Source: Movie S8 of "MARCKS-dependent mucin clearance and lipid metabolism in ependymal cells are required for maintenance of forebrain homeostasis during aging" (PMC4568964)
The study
The authors examine ependymal cells, the epithelial lining of the mouse brain ventricles, in young (2-month) and old (2-year) mice, and ask what the protein kinase C (PKC) substrate MARCKS does in them.

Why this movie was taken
It follows MARCKS live in adult tissue. A MARCKS::YFP construct was electroporated into the brain of a 2-month-old wild-type mouse; the ventricular wall was removed 60 h later as a wholemount and kept ex vivo for up to 36 h. Gray shows MARCKS::YFP only. The tissue is imaged before and after adding PMA, a drug that activates PKC. Single panel, 38 frames, 244 by 173 pixels. The frame of PMA addition, frame interval and scale are not given, and no clock or scale bar is visible in the frames seen.

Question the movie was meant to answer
Where is MARCKS::YFP in a young ependymal cell, and does its distribution change when PKC is activated?

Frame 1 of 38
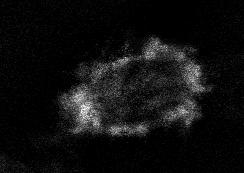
An ependymal cell lines the brain ventricle, where its cilia move cerebrospinal fluid and its lateral membranes join it to neighbours in an epithelial sheet. Here one cell expresses MARCKS::YFP strongly while the surrounding tissue is almost dark, as expected from mosaic electroporation, so its outline can be read without overlap from labelled neighbours.

In other cells, MARCKS holds to the inner face of the plasma membrane by two weak attachments: a myristoyl lipid tail and a basic effector domain drawn to acidic lipids such as PIP2. There it sequesters PIP2 and links membrane to actin. PKC phosphorylates the effector domain, cancelling its positive charge, and MARCKS can then slip into the cytosol. PMA, a diacylglycerol mimic, will test whether that switch operates in this cell.

For now MARCKS is mostly held at the cell border, presumably the unstimulated state, since PMA timing is not given. The reporter forms an uneven, nearly continuous rim around a dimmer interior, with its densest stretch at one end. That patch could be local enrichment, or folded or tilted membrane within the optical section. The weak interior signal may be a cytosolic pool or out-of-focus apical or basal membrane. Release should dim the rim and fill the interior.

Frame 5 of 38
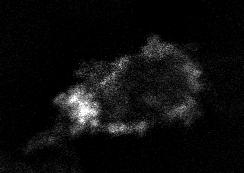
MARCKS stays mainly at this cell's membrane, and nothing yet looks like PKC-driven release. Through frame 4 the rim only fluctuates. Then, in a single step, the dense end brightens sharply while the far side of the rim weakens and the interior becomes slightly darker. Release into the cytosol should fill the interior, so this argues against it at this point.

Two structures also become clearer: a straight membrane stretch set inside the former upper border, and a process leading away from the dense end, only faintly traceable before. Such an abrupt, simultaneous change is most simply explained by a slightly different depth of the cell entering focus, perhaps because the tissue moved. The process may be a basal extension of this cell, though it could belong to a weakly labelled neighbour. Real accumulation of MARCKS at that end, or contraction folding its membrane, remains possible; persistence in later frames would not by itself exclude a lasting focus shift. Whether PMA is present yet cannot be told.

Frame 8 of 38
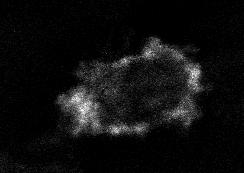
MARCKS is still held at the membrane, with no sign of release. The rim stays well defined at frame 8: the far side is brighter and the upper border forms a thin continuous line, while the interior remains dim. A brief, slight rise inside the cell at frame 6 does not last.

The changes seen at frame 5 largely reverse, which favours a shift in imaging depth over MARCKS accumulation or contraction. The straight inner stretch is lost by frame 6, and the process fades. The dense end dims, brightens again at frame 7 together with a partial return of the process, then dims once more as the far rim strengthens. Opposite ends of the cell trading brightness back and forth fits a tissue that tilts or drifts slightly through the optical section. The dense end nevertheless remains MARCKS-rich in every frame, so it is probably a stable feature, either folded membrane or real local enrichment. PMA timing still cannot be read from the cell.

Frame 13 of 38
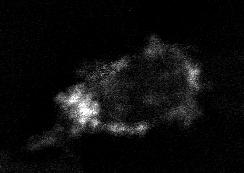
MARCKS remains bound at the cell's membrane, and nothing yet indicates PKC-driven release: through frame 13 the interior stays about as dim as before, or slightly darker, where displaced protein should have filled it.

The cell instead returns to the appearance it had at frame 5. The dense end brightens at frame 10 as the process reappears, both ease back by frame 11, and at frame 13 both are strong again, while much of the upper and far rim weakens and the oblique inner stretch of the upper border returns. This recurrence strengthens the case for the tissue moving through the optical section. The dense end and process rise and fall together, so they probably lie at a similar depth; the process may emerge from that end, although their junction is too faint to settle this.

The dense end does stay brighter from frame 10 onward than at frames 8 and 9, so slow MARCKS accumulation there, superimposed on the movement, cannot be excluded.

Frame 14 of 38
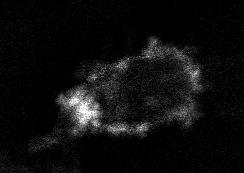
MARCKS remains at this cell's membrane, and one frame on there is still no release. The upper border is again a thin, nearly continuous line and the far rim has filled in, while most of the interior stays dark. Membrane emptied of MARCKS by PKC would not be expected to regain it so quickly without a matching change inside the cell, so the gaps at frame 13 were probably membrane lying briefly outside the optical section.

This time the dense end does not dim as the rest of the rim recovers, and the process fades only slightly. That departs from the earlier trading of brightness between ends, so simple tilting no longer explains everything. Slow enrichment of MARCKS at that end, or membrane folding there, becomes a little more plausible, but one frame cannot settle it. A faint haze beside the dense end was already present at frame 13, so it is not evidence of newly released protein.

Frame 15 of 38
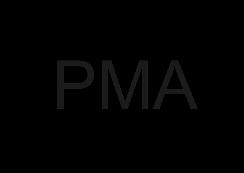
The cell is now, presumably, meeting PMA: a title card naming the drug replaces the image, so the missing MARCKS::YFP signal says nothing about the protein. The card most simply marks the addition, making frames 1 to 14 the untreated baseline and settling the timing that earlier notes left open. At rest, then, this young cell keeps MARCKS mainly at its membrane. The changing rim, the process and the brightening dense end all arose without the drug, so none of them was a response to PMA.

In other cells, PMA crosses the membrane, binds the C1 domains of conventional and novel PKCs and holds them active at the membrane, beside MARCKS; displacement often follows within minutes. How much time the card hides is unknown, so release could already be under way when the cell reappears. A convincing response must exceed the baseline fluctuations: sustained rim loss, including at the dense end, with a matching rise inside the cell.

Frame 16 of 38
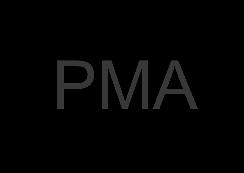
The ependymal cell is still hidden, so nothing can be said about where MARCKS::YFP is at frame 16. The PMA title card only grows brighter, a fade added in editing that carries no information about the protein or PKC activity.

Card frames probably do not represent recorded time, so they should not be counted as minutes of drug exposure, and how fast MARCKS responds cannot be measured across this gap. The useful comparison will be between the cell at frame 14, with a nearly continuous MARCKS-rich rim, a bright dense end and a mostly dark interior, and the first frames after the card. If the rim is already weaker and the interior brighter there, release could have begun unseen. A changed focus after drug addition could mimic part of this, so the shift would need to persist.

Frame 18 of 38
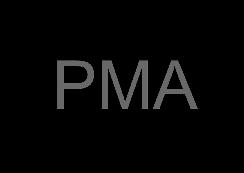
The ependymal cell stays out of view through frame 18, so whether PKC has begun to move MARCKS off its membrane remains unknown. The PMA title card simply continues its steady fade-in, an editing effect that reports nothing about MARCKS::YFP.

The hidden interval still limits what can be concluded later. In other cells, phorbol ester-driven displacement of MARCKS can take minutes, and the drug must first diffuse to a cell within a wholemount, so the first view after the card could catch the protein before, during or after any release. If the rim is still intact then, that would not show the cell is unresponsive; if it is already depleted, the onset will have been missed. The untreated reference remains the cell at frames 1 to 14, MARCKS-rich at its border and dim inside.

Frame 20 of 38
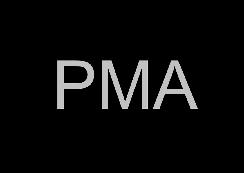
The ependymal cell remains hidden at frame 20, so these frames add nothing on whether MARCKS::YFP is still at its membrane. The PMA title card has only become brighter since frame 18, which is editing and says nothing about PKC activity.

The first view after the card will need reading by pattern rather than by overall brightness. If PKC only moves MARCKS, the cell should keep roughly the same total reporter while the rim loses signal and the interior gains it. Dimming of rim and interior together would point instead to bleaching or a lost focal plane. Protein freed from the membrane could also gather on internal vesicles, as phosphorylated MARCKS has been reported to do in some other cells, so either a diffuse or a punctate interior would be compatible with release.

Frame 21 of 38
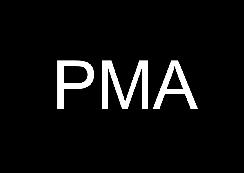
The ependymal cell is still hidden at frame 21, so where its MARCKS::YFP now sits, at the membrane or inside, cannot be read. The PMA title card has only reached what looks like full brightness, an editing step that reports nothing about PKC or the reporter.

The state of the cell therefore remains as it was last seen at frame 14, with MARCKS mostly at its border and little in its interior. Whatever PMA has done since then, if it was added at this point as the card implies, has gone unrecorded here, and the absence of signal should not be taken as loss of MARCKS from the membrane.

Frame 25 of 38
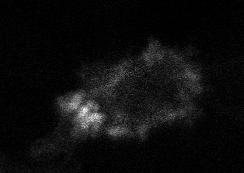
The ependymal cell is back in view, and after presumed PMA exposure its MARCKS still lies mostly at the periphery, but the balance has already moved toward the interior. Signal inside is now about 0.9 times that along the border, against 0.6 to 0.8 in every untreated frame. The border has changed from the thin, nearly continuous line of frame 14: it is now broader, fuzzier and patchy, although the centre still looks darkest. The dense end remains by far the richest in MARCKS and looks lumpy, and the process beyond it is still faintly visible.

This could be early release, with phosphorylated MARCKS leaving the membrane but remaining near it or gathering on vesicles or membrane folds. PKC-driven actin remodelling could also ruffle the border. However, the recording is smoother after the card, so fuzziness and absolute brightness cannot be compared safely with frame 14, and the rich end and lower border have shifted together by a few hundredths of the cell's length, as tissue disturbed during drug addition would. With focus possibly changed too, translocation is not yet shown; a lasting loss of rim with a filling interior would be needed.

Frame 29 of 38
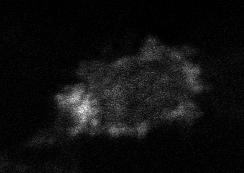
MARCKS now appears to be spreading into the cell's interior, a change that matches PKC-driven release. The dark centre of frame 25 takes on a diffuse, grainy signal by frame 27, and at frame 29 that signal extends across most of the cell body, about half as bright again as at frame 25 and now above the average along the border. The rise lasts over several frames, unlike the brief one at frame 6. The dense end keeps its brightness but holds a smaller share of the cell's reporter and loses its inward lobe, while the oblique inner stretch dissolves into the general haze. Probably phosphorylated MARCKS is losing its hold on acidic lipids and entering the cytosol.

Release is at most partial: the dense end is still the richest site, and clumps along the far and lower border persist or even brighten slightly, so some MARCKS stays on membrane, perhaps in folds or on vesicles near it. Apical or basal membrane drifting into the section could also fill the interior, and the lost inner stretch and thinner process allow for some focus change. Continued filling while the dense end fades would favour release.

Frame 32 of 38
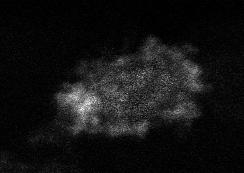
MARCKS fills this cell's interior further, which strengthens the case for PKC-driven release. The rise is not smooth: the interior dims slightly at frame 30, recovers at frame 31, and by frame 32 carries its strongest grainy signal since the card, about half again that of frame 29. Part of the last step is not redistribution, because the whole cell brightens by roughly a third, border clumps included, and the dim surroundings rise slightly too. The shift in balance is the safer evidence: the dense end's share of the cell's reporter falls as the interior's grows. The clumps on the lower border merge into a softer band and the dense end becomes more diffuse toward the cell body.

Phosphorylated MARCKS is probably leaving the membrane for the cytosol, where it would no longer sequester PIP2 or link membrane to actin. Release remains incomplete, since the dense end and far-border clumps are still the richest sites and do not lose signal outright. The dip at frame 30 and the fading process suggest that focus still varies, so apical or basal membrane could contribute to the filling.

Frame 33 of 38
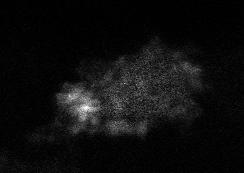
MARCKS has become almost evenly spread through the far two-thirds of this cell, where the border now barely stands out. The far-border clumps that still held it at frame 32 lose nearly half their signal in one step, while the grainy interior dims by only about a tenth. The brief brightening of the whole cell at frame 32 has ended, which accounts for part of both drops. Compared with frame 31, when the cell was about as bright overall, the interior has gained roughly a quarter and the far border has lost roughly a quarter. Losing rim while gaining interior is what PKC-driven release predicts.

The dense end stays bright, however, and its signal tightens into two foci while the far rim weakens. That resembles the exchange between ends seen before PMA, so tilt or a focus shift probably contributes to the abrupt drop. Unlike at frame 13, though, the weakened rim now surrounds a filled interior. The dense end apparently retains MARCKS, perhaps on folded membrane or clustered vesicles. Persistent rim loss would strengthen the case for release.

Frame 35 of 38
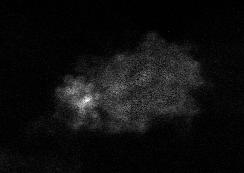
MARCKS continues to shift from border to cell body: at frame 35 the interior gains about a sixth in signal over frame 34 while the lower border and the dense end lose it. Clumps on the lower border, still distinct at frame 34, merge into the diffuse signal of the cell body. The far rim loses little more in brightness, but no longer stands out from the filled cytoplasm beside it. The dense end, MARCKS-rich throughout, dims moderately and keeps one short bright streak at its inner side, where one of the two foci lay at frame 33, perhaps a membrane fold where the protein is still held. Probably PKC-phosphorylated MARCKS is now largely cytosolic in the cell body, with a residual pool at that end.

The cell also moves abruptly. Between frames 34 and 35 the dense end shifts sideways by about a twentieth of the cell's length and the process by more, and the process, briefly bright at frame 34, nearly vanishes. Tissue movement or contraction has therefore changed what the section cuts, and may exaggerate this last step. The filled interior, however, has outlasted several focus shifts, which favours real redistribution over focus alone.

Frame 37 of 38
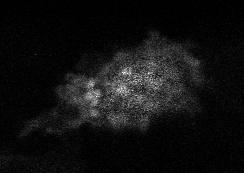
MARCKS is now richest inside the cell body: for the first time the interior rivals or exceeds the dense end. The change is not gradual. At frame 36 the dense end keeps its bright streak, and a soft band near the upper border and spots along the lower one stand out again. At frame 37 the outer part of the dense end is dim, the streak has broken into several weaker foci near where it lay, and the interior rises by about a sixth. This pattern fits PKC-driven release now drawing on the most persistent membrane pool, although the foci show that some MARCKS stays there.

The interior is uneven, with bright patches. Some MARCKS may therefore be on vesicles or folded membrane rather than free in the cytosol.

The process reappears in the same step, and the lower border, dense end and process have moved a little further toward the upper side, so the section probably shifted, and apical or basal membrane could add to the interior signal. Because the process brightens as the dense end dims, my earlier inference that they share a depth is weakened, unless the dense end has truly lost MARCKS.

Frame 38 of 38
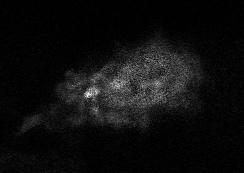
MARCKS ends the movie spread through the cell body, without the rim that held it before PMA. At frame 38 the interior is dimmer than one frame earlier, but the whole cell dims with it, so its share of the reporter is unchanged, and no continuous border returns. Persistence through repeated focus shifts makes PKC-driven release from membrane to cytosol the best explanation, though apical or basal membrane in the section may still contribute.

Release is not complete. Where the dense end meets the cell body, the foci give way to one compact spot, now the brightest in the cell, while the rest of that end stays dim. It lies close to one of the foci of frame 37 and so is probably a remnant of the same pool, perhaps MARCKS on clustered vesicles or folded membrane. The dense end and process have shifted again toward the upper side, so the cell or its tissue is still moving.

For this young cell, then, MARCKS is mainly membrane-bound at rest and largely intracellular after presumed PMA exposure. One cell without a time scale, and without a vehicle treatment in the same movie, cannot give the rate or prove PKC dependence.

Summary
MARCKS binds the inner face of the plasma membrane through a myristoyl tail and a basic domain that holds acidic lipids such as PIP2. In other cells, PKC phosphorylation weakens this hold and MARCKS moves from membrane to cytosol [PMC6733457]. PMA mimics diacylglycerol and keeps PKC active.

In this ependymal cell, MARCKS::YFP formed an uneven peripheral rim around a dim interior through frames 1–14, with one end richest. That end brightened before the drug, while rim gaps came and went; the rich end and far rim traded brightness, probably through focus shifts. The PMA card hid the cell from frame 15 through frame 24. At frame 25 the rim was still present but broader and patchier, and the interior was already brighter relative to it (about 0.9, against 0.6–0.8 before). The ratio passed 1 around frames 26–27, reached about 1.5 at frame 32 and stayed near 2 from frame 33. The rim stopped standing out around frames 33–35, the rich end dimmed by frame 37, and frame 38 shows a filled cell body with one compact bright spot. Partial, PKC-driven release probably explains this sequence, although its rate cannot be measured.

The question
The movie answers partly. MARCKS::YFP is mainly at the cell periphery at rest, which frames 1 and 14 show clearly, although they do not separate membrane from folds or vesicles close to it. After presumed PMA addition, its distribution changes: frame 32 has both a filled interior and residual rim, and frame 38 has a filled interior without a continuous rim. This lasting pattern far exceeds the fluctuations before PMA and supports release into the cell.

The companion movies help. The 2-year-old cell of Movie S9, shown with the same card, already has much reporter inside and gains none relative to its border, so the procedure alone need not fill a cell, although age differs too. In the cultured ependymal cells of Movie S7, vehicle leaves MARCKS at the membrane and PMA moves it inward, onto the rims of round organelles.

Changing focus could exaggerate the change here by bringing apical or basal membrane into view, and the recording is smoother after the card, so ratios are safer than absolute brightness. With one cell, no vehicle or PKC inhibitor in this tissue and no time scale, the movie does not prove that PKC causes the change.

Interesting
The MARCKS-rich end brightened before PMA and kept its signal longest. It could be folded membrane, or a specialised domain perhaps near the off-centre ciliary basal bodies. I am confident of the asymmetry but not its cause. Z-stacks with a membrane dye and basal-body marker would test this.

One compact spot remains at frame 38, where the rich end meets the cell body, close to a focus at frame 37 and probably a remnant of the streak seen at frames 35–36. It could be MARCKS on clustered vesicles, as the organelle rims in Movie S7 suggest, or a surviving membrane fold. No such rings are resolved here. I am confident of the spot but unsure of its identity. Endosome and lysosome markers, plus a non-phosphorylatable MARCKS, would help separate these.

The rich end and process swing toward the cell's upper side after the card, mostly from frame 34 on: by frame 38 the rich end lies about a tenth of the cell's length from its place at frame 14, and the process farther. The upper and lower borders move the same way, and the middle of the body narrows little. Tissue drift or tilt explains this most simply; contraction as PKC alters membrane–actin links is possible, with low confidence. Volumetric imaging with an independent membrane label, vehicle controls and PKC inhibition would test it.

